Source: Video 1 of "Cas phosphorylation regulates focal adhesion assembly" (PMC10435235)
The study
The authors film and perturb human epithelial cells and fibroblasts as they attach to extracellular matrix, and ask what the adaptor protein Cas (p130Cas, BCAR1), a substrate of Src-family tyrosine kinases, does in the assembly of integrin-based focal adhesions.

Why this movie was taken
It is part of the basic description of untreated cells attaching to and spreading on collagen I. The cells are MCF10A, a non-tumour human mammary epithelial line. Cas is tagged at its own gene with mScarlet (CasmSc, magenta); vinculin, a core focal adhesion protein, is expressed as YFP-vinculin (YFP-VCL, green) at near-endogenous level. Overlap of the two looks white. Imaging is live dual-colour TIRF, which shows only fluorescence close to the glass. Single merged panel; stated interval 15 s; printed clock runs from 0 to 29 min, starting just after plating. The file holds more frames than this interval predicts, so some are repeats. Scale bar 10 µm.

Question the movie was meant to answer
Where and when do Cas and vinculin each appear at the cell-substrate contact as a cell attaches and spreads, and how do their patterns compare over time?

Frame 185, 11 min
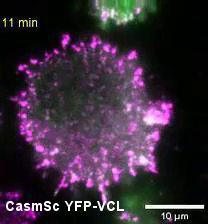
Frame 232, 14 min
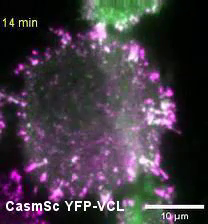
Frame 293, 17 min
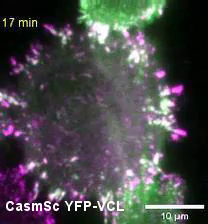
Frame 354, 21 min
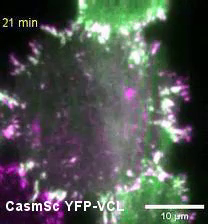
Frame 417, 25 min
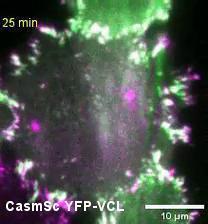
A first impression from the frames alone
Single adhesions fill with vinculin from the cell-body end while Cas leads at the outer tip. Seen: the lobe base whitens at about 9 min with a Cas-rich outer part. The same polarity recurs at the upper flank at 13-14 min and along the new streak at 21-28 min, whose tip whitens last. Inference: either the adhesion grows outward, so the tip is simply younger, or pulling is unequal along one adhesion and opens talin from the inner end. The second would mean that composition is patterned within an adhesion, beyond a simple time delay.

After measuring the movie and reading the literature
Adhesions add Cas outside; vinculin follows behind
In one spreading cell, contact sites extend outwards with Cas at the newest outer tip and vinculin usually following one to two and a half minutes later, so the colour gradient along each site can mostly be read as age, a pattern the source paper already reports.

The decisive tests of cause could not be run: there is no fixed landmark on the glass, no talin sensor and no myosin inhibition. What follows separates age from filling only through timing, mainly in one cell.

The pattern is real in this cell. The right lobe, upper flank and late streak whiten from the cell-body end, with Cas colour left at the outer tip; left-side arms mirror this. Vinculin lies about 0.2 um deeper than Cas in 14/14 sectors at 5-9 min and 10/11 at 9-14 min, the same way on left and right, fading after 21 min, when the one top sector reverses. Channels align in the interior. A cruder raw-intensity score did not show the polarity (14/54); saturation makes it unreliable, but it counts against. Video 3 repeats the profile (18/18 sectors), Video 8 fibronectin is mixed, and Video 8 collagen does not confirm it.

If vinculin filled from the inner end, its lag behind Cas should grow towards the tip. Both fronts move outward in 49/54 regions, so the sites extend. Lag grows outward in only 24/54 regions, and in 9/22 of those with a measurable lag (median -15 s/um, CI -25 to 3). An implanted 20 s/um was recovered in 51/54. A typical outward filling of that size is therefore disfavoured here. Video 8 gives no outward growth of lag either, though 25/59 collagen regions have no lag to test. Video 3 is too weak: its implanted signal was not reliably recovered.

Two results go against a simple constant delay. Hand-drawn lines in the right lobe show lag growing towards the tip (about 7-57 s/um uncorrected), although automatic regions there do not agree (3/7). And lag shrinks outward in the streak and, after crosstalk subtraction, on fibronectin (11/35 positive, p=0.009) and marginally in this movie (17/37, p=0.046). Local filling in fast spikes remains possible; force is untested.

The source paper already has the finding. It states that Cas is added at the outer edge and vinculin later and farther in, reads the spatial order as temporal order, and puts force after it. Figure 1D appears to show this lobe as a kymograph; Figure 4 and its first supplement plot the gradient. Head-tail differences for other adhesion proteins are also known. My addition is a small timing test, which favours age over general inner-end filling.

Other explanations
(a) Position-dependent filling, for example unequal pulling opening talin from the inner end: about 0.12 as a contributor in some adhesions. For: four right-lobe lines; in the spike Cas half-times are 14.4-15.7 min over the outer part while vinculin runs 16.2-19.6 min. Against: streak reversed; automatic regions do not show it. The flat-Cas subset (6/9 positive, 14 s/um in Video 1) is uninformative because the mirror selection gives 10/10 and 31 s/um. Force: untested.
(b) Sliding or fusion of clusters rather than growth in place: about 0.08; not excluded without a landmark.
(c) Channel misregistration: about 0.02 for Video 1 (same outward sign left and right, interior offset about 0). It probably affects v8COL.
(d) Saturation, display gain or crosstalk creating the gradient: about 0.03. These clearly bias absolute lags, and subtraction shifts some lag slopes to negative, never to significantly positive in Video 1.

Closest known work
Nearest: PMC10435235 (source; passages and figures opened): same cell line, same polarity, same explanation by order of recruitment, with force as a later step. Left as new: only a small regression of lag on position within adhesions.
PMC7841166 (passages opened): paxillin protrudes at adhesion heads facing the membrane edge, vinculin, zyxin and VASP at tails; same axis, other proteins, structure rather than timing.
PMC6345628 (passages opened): p130Cas enriched at filopodia tips, and filopodia adhesions can give rise to focal adhesions; fits the magenta spike, no Cas-vinculin timing seen.
PMC8009661 (passages opened): vinculin accumulates faster in maturing nascent adhesions; timing against traction, not position.
PMC5092051 (passages opened): same group, phospho-Cas in front adhesions; no within-adhesion timing met.
PMC6639384, PMC4491829: abstracts only.

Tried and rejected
Flat-Cas subset as evidence of filling: mirror selection gave a larger slope. Raw C-minus-G per region: came out against the polarity (14/54), judged confounded, replaced by edge profiles. Misregistration: rejected for Video 1. Claim from the first draft that all four panels were adequately powered for the lag test: withdrawn for Video 3. Lobe lines taken alone as general: streak and, after crosstalk subtraction, left arm go the other way. Video 7 inhibitor panels viewed only.

